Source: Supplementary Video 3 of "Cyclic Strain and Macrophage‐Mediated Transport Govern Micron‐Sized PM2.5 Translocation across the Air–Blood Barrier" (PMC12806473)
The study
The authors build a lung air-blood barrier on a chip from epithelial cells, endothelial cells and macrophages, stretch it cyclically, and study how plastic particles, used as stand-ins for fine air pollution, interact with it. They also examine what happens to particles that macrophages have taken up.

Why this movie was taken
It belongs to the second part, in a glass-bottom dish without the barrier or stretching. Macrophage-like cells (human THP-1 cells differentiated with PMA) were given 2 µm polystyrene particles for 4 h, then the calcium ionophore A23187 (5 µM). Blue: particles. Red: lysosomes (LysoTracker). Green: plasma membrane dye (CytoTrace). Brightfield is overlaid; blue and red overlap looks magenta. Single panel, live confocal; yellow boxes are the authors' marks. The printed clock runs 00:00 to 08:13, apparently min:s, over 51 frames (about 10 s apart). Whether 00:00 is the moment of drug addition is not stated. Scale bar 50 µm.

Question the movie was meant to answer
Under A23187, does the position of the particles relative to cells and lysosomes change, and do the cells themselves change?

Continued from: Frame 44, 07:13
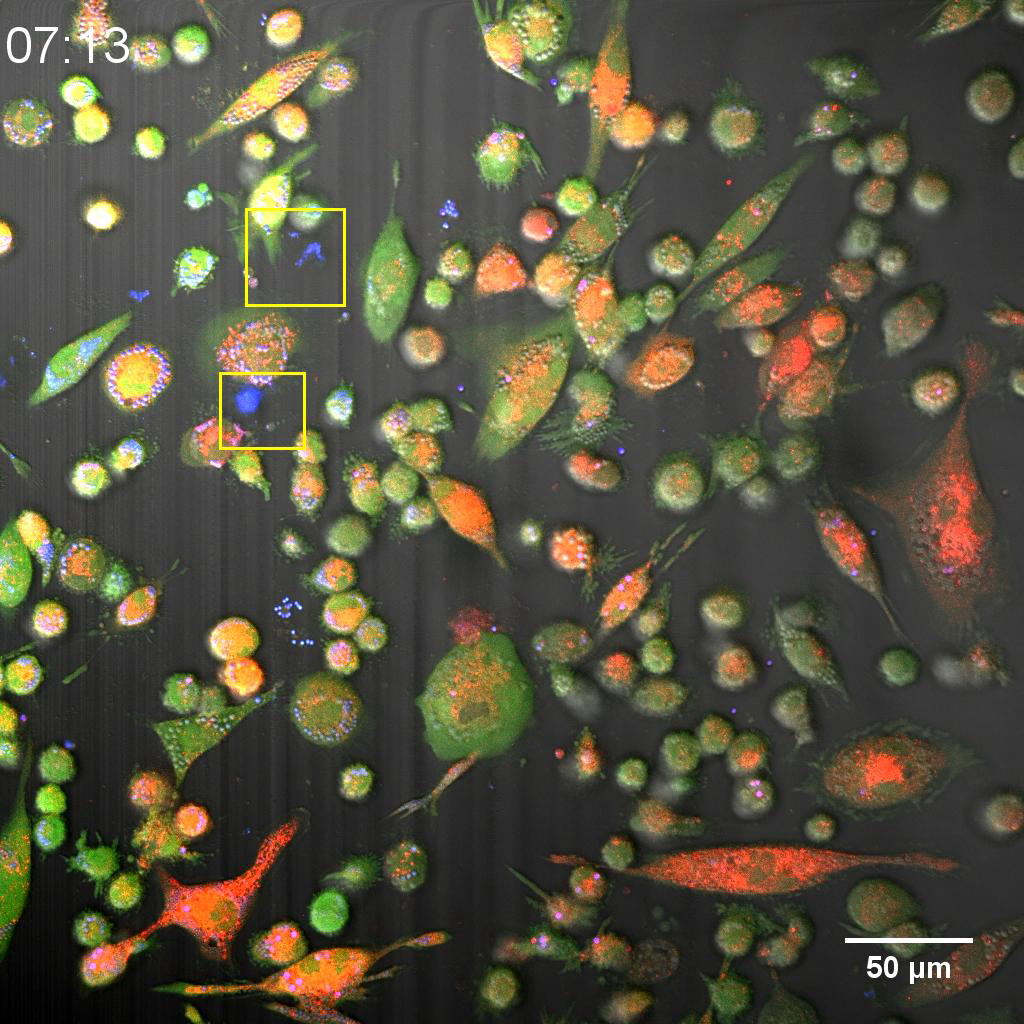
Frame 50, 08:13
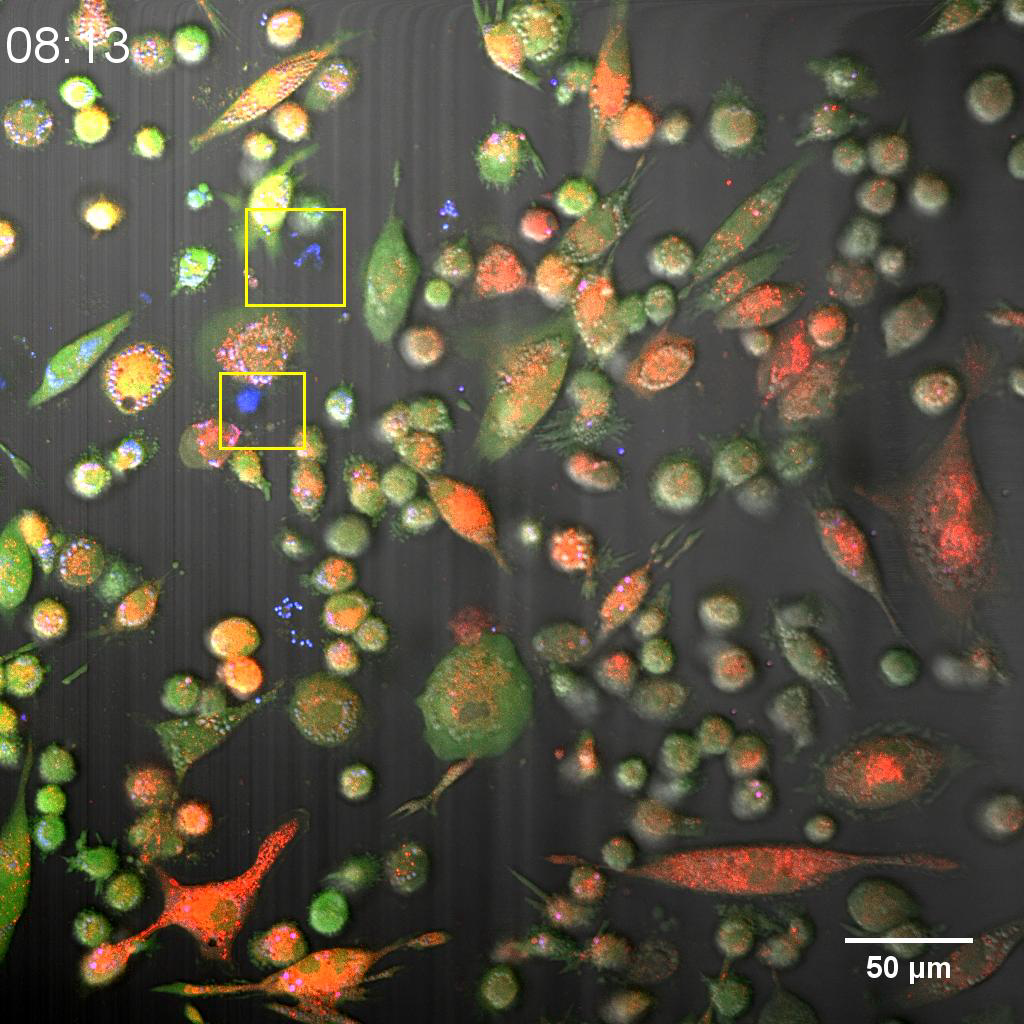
Damage spreads to more individual macrophages, still without a traceable bead release. In the round cell whose beads ring its edge, beside the left spindle cell, a small dark spot that has been there since the start enlarges abruptly between 07:43 and 07:53, from about 3.5 to 5.5 µm across, and stays large. It lacks LysoTracker and membrane dye, so it is probably a fluid-filled vacuole that has swollen. Failing ion balance could do this, as could fusion with other vacuoles. The bead ring stays in place around it. The lower bead-laden cell keeps its broad, pale bleb, with its beads still in the cell.

The knot of cells toward the lower left collapses most clearly: its LysoTracker signal nearly halves within this minute and its cell outlines dissolve. A bead-packed triangular cell nearby has also gone pale with its beads still lodged in it. A triangular cell in the upper centre dims and blunts its corners from about 07:30, consistent with cortical failure or lost adhesion.

The loose cluster in the upper box rearranges but hardly travels, the dense body stays put, and the cluster near the spindle cell's tip fades, probably leaving focus. Over eight minutes, the cells fail patchily and particles appear outside them, but expulsion remains unproven. Without an untreated control, neither can be firmly assigned to A23187.

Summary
PMA-differentiated THP-1 macrophages begin with beads already engulfed, many lying in LysoTracker-rich cytoplasm, as expected if phagosomes have fused with acidic lysosomes. A23187 should raise calcium, which in other cells drives lysosome exocytosis and, if sustained, damages cortex and membranes. Cells respond one at a time. By 01:40 a membrane extension near the lower edge breaks into round bodies, and by 02:51 the spiky cell beside it is a dim oval. An oval cell fades between 02:51 and 04:01, and a round bead-laden one from 04:31. A dense particle body fades in between two bead-laden macrophages from 03:31 and drifts away from the lower one. The upper of these grows a membrane skirt from 04:41 and dims from about 05:20; the lower one's process beads by 05:42, then a pale bleb grows from about 05:52. A bead cluster appears over a cell process in the upper box at 05:32 and has moved off it by 07:13. A pre-existing vacuole-like spot enlarges at 07:53, and a knot of cells collapses by 08:13. Many spread cells persist, so the response is patchy.

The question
Partly. Particle positions relative to cells do change: the dense body is absent at 02:51 and present at 04:01, and the upper-box cluster lies near the tip of a cell process at 06:02 and clear of it at 08:13. Neither carries detectable LysoTracker, so the movie does not show particles leaving together with lysosomes. Both fade in as if coming into focus, no exit is seen, and most internal beads stay put, so expulsion is not shown. Detachment from a cell surface, drift or settling remain possible; in the companion 10 µM movie, a large aggregate also crosses open space with no visible source cell. Some cells clearly change, by dimming, rounding, bulging, beading of processes or vacuole swelling (01:20–08:13). Without an untreated control or a known addition time, A23187 cannot be confirmed as the cause.

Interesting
Individual macrophages dim at different times while keeping their beads; a round cell near the upper left does so between 04:31 and 06:02. The lost signal fills the cell body, so it may be leaking contents after membrane injury. Moderately sure of the pattern, since these losses exceed the dimming of the whole field, but unsure of the cause. Propidium iodide plus a calcium reporter would test it.

In the upper bead-laden macrophage, LysoTracker puncta remain at 06:02 after diffuse signal falls. Some lysosomes may stay acidic while the cell fails. Low to moderate confidence; galectin-3 recruitment and a ratiometric pH probe would separate lysosome rupture from dye loss.

Bead load alone does not seem to set which cells fail. The two earliest to fade show only a few beads, bead-packed cells fail later, and several large spread cells persist. Weaker adhesion or incomplete differentiation could matter more. Low confidence, because I did not count cells. Scoring failure against bead number and spread area, with bead-free and vehicle controls, would test it.

